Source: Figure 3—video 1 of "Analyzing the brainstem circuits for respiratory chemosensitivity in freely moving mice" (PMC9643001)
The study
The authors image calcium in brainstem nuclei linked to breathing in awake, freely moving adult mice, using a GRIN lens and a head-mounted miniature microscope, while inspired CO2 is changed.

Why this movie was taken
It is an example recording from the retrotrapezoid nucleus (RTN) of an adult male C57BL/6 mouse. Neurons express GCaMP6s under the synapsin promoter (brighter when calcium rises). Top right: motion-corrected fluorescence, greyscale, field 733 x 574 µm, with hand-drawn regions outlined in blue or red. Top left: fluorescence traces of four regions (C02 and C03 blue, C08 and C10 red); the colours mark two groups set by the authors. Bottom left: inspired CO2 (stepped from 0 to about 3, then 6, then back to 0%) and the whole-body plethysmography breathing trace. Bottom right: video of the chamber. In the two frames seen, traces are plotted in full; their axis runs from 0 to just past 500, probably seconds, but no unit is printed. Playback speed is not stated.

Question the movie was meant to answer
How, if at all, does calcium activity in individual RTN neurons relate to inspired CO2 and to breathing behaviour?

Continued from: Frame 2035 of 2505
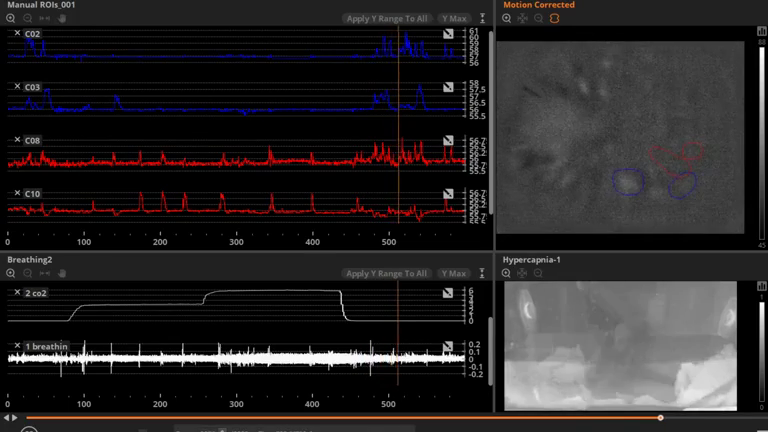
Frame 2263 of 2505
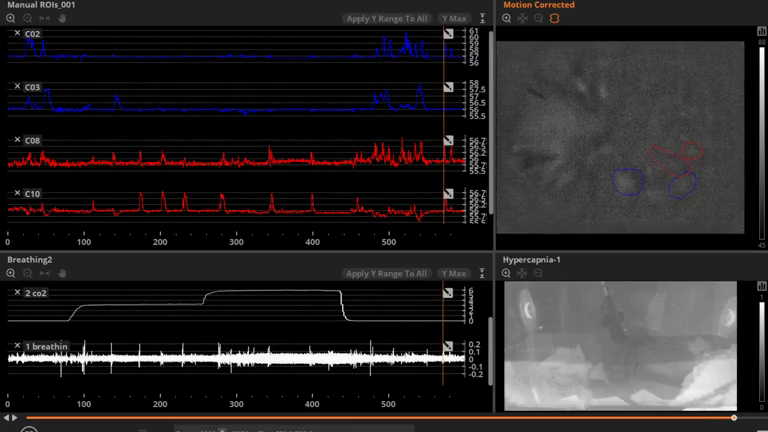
C02 and C03 fire a second recovery bout at about 512 to 549, then fall silent although inspired CO2 is still 0 and breathing is narrow. Lack of added CO2 may permit their activity but does not sustain it, so simple release from CO2 suppression is not enough.

C02, the rounded soma, is active through most of the bout, while C03, the oval one, rises only slightly until about 535 and then strongly to a peak near 540, when both are bright. The two cells thus have partly separate drive with occasional shared recruitment, probably by bursts of spikes. An unoutlined soma between them brightens near 521 with C02, so at least one more cell takes part.

The mouse makes only small to moderate movements during the bout and little change of head position near the peak. A brief larger movement at about 547 to 550, with a breathing deflection near 550, comes as the cells switch off, and it is then still to about 566. Neither that movement nor that deflection evokes C10.

C08 bursts with C02 during the bout. C10 dips lowest at C03's peak, as expected if the processed image darkens beside a bright neighbour, so inhibition need not be invoked.

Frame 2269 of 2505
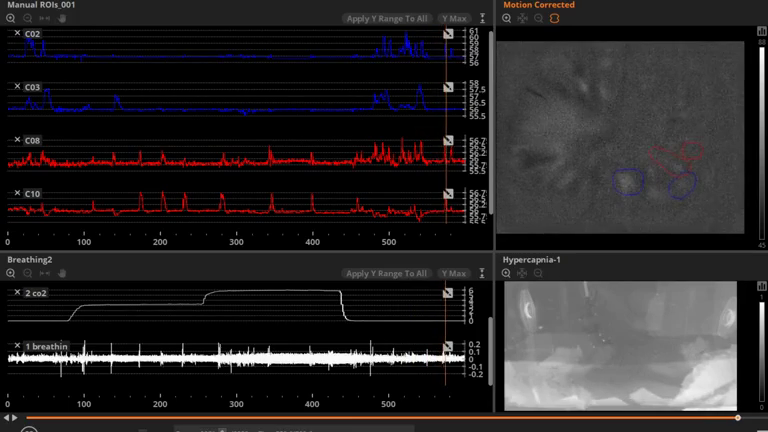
C02 breaks its silence with a brief calcium transient near 572, about two minutes after inspired CO2 returned to zero, so a change in the gas cannot trigger it. Its rounded soma brightens sharply and has mostly faded by about 573, while the oval C03 region stays dark. That again shows partly separate drive to these two cells and suggests a short spike burst rather than a sustained bout.

C10's elongated soma and C08 brighten at the same moment. C02 can therefore fire together with the pair that burst during hypercapnia, which suggests one brief input reaching both groups.

A breathing deflection near 570 comes just before the transients; its full height is hidden behind a display icon, but it clearly exceeds the surrounding breaths. The mouse swings its head and microscope to a new position as the cells brighten, then holds it while they fade. A breath-linked event, the movement or an arousal that includes both could recruit them. The field stays largely in register, so a focus change cannot explain a cell-sized flash in C02 and C10 that fades without further movement.

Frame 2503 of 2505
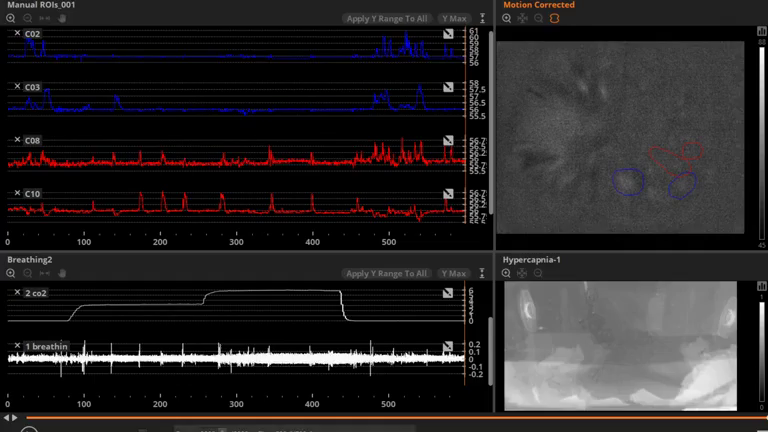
C02 fires one more brief burst near 580 and then stays quiet to the end of the record at about 599. Inspired CO2 remains at 0 throughout, so neither the burst nor the silence follows the gas. C03 stays flat. C08 peaks with C02 and C10 gives at most a small rise, so a shared brief input can again reach both groups; C08 lies too far from C02 for scattered light to be the simplest explanation.

A small breathing deflection near 579, with slight movement, comes about one second before this burst. After it the mouse is nearly still, breathing is even and all four cells are quiet.

Across the session, none of these four neurons tracks CO2 level. C02 and C03 fire mostly without added CO2, as inhibited RTN neurons do in related work from the same group (PMC10773801), but neither is continuously active even then. C10 bursts at breathing deflections whatever the CO2 level, often with C08. Those deflections usually come with a movement, so sighs, arousal and acts remain entangled, and one recording cannot separate them.

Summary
The RTN contains neurons that sense CO2/H+ and excite breathing; GCaMP6s reports their calcium, and that of other local cells, as a slow proxy for spiking. Times are seconds, the unit of the authors' control recording on the same axis.

In 0% CO2, C02 and C03 fired between about 21 and 59, while the mouse was fairly still, and were quiet before the gas rose near 80. At 3% CO2 (about 100–255), the resting breathing envelope did not change. C03 gave one transient at 138–149, and C10 burst from 171, 200 and 229, with C08 joining to varying degrees. At 6%, the mouse became restless at about 276 and its breathing envelope widened, reaching about 1.7 times its former size and staying wide during later stillness. C10 gave only brief bursts from 276, 342 and 396; C02 and C03 stayed silent. Inspired CO2 fell to zero between 437 and 450, but breathing narrowed only between about 450 and 480. C10 burst again near 457. C02 and C03 resumed in bouts at about 478–502 and 512–549, with C08 active too; C02 fired briefly near 572 and 580.

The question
The movie answers partly. None of the four neurons visibly holds calcium in proportion to inspired CO2 or ventilation, most clearly during 6% CO2 (frames 1309–1633). C02 is active only in 0% CO2 and C03 mostly so (frames 427, 2017, 2263), the pattern that the same group calls inhibited, with rebound (PMC10773801), but their silence begins before CO2 rises. C10, often with C08, bursts at breathing events rather than at gas changes: all seven of its large bursts from 171 to 457 began within about two seconds of a breathing deflection, more often than chance predicts (frames 877, 979, 1399, 1609, 1837). The reverse fails, since more than half of the deflections brought no C10 burst. Movement usually accompanies the effective deflections, but movement alone does not suffice. One animal, one CO2 sequence, no cell identity and weak sensitivity to tonic firing leave cause unresolved.

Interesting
1. C02 and C03 resume about 30 seconds after inspired CO2 reaches zero, as breathing finishes narrowing. Slow tissue washout and relief from CO2 inhibition could explain this, but both are also silent during vigorous movement at 0% CO2 (about 60–80 and 506). The delay is clear; its cause is uncertain. Repeated CO2 steps with tissue pH measurement and scored behaviour would separate them.

2. C10's bursts coincide with breathing deflections across 3%, 6% and 0% CO2. Some RTN cells may be recruited with sighs, and parafacial NMB or GRP neurons can drive sighs (PMC12187131). Confidence in the coincidence is fairly high; in the sigh reading it is moderate, because movement also disturbs the plethysmograph. Sighs could be scored blind from expanded airflow, calcium aligned to them and compared with movement-only events, then sighs evoked.

3. C08 shares C10's bursts during CO2, but bursts with C02 and C03 in recovery, and C02, C08 and C10 fire together near 572. C08 may take input from both groups. C10's dips follow C03's brightness and look like darkening around a bright neighbour, so inhibition is not established. Two-photon imaging or source separation with neuropil subtraction would test both.

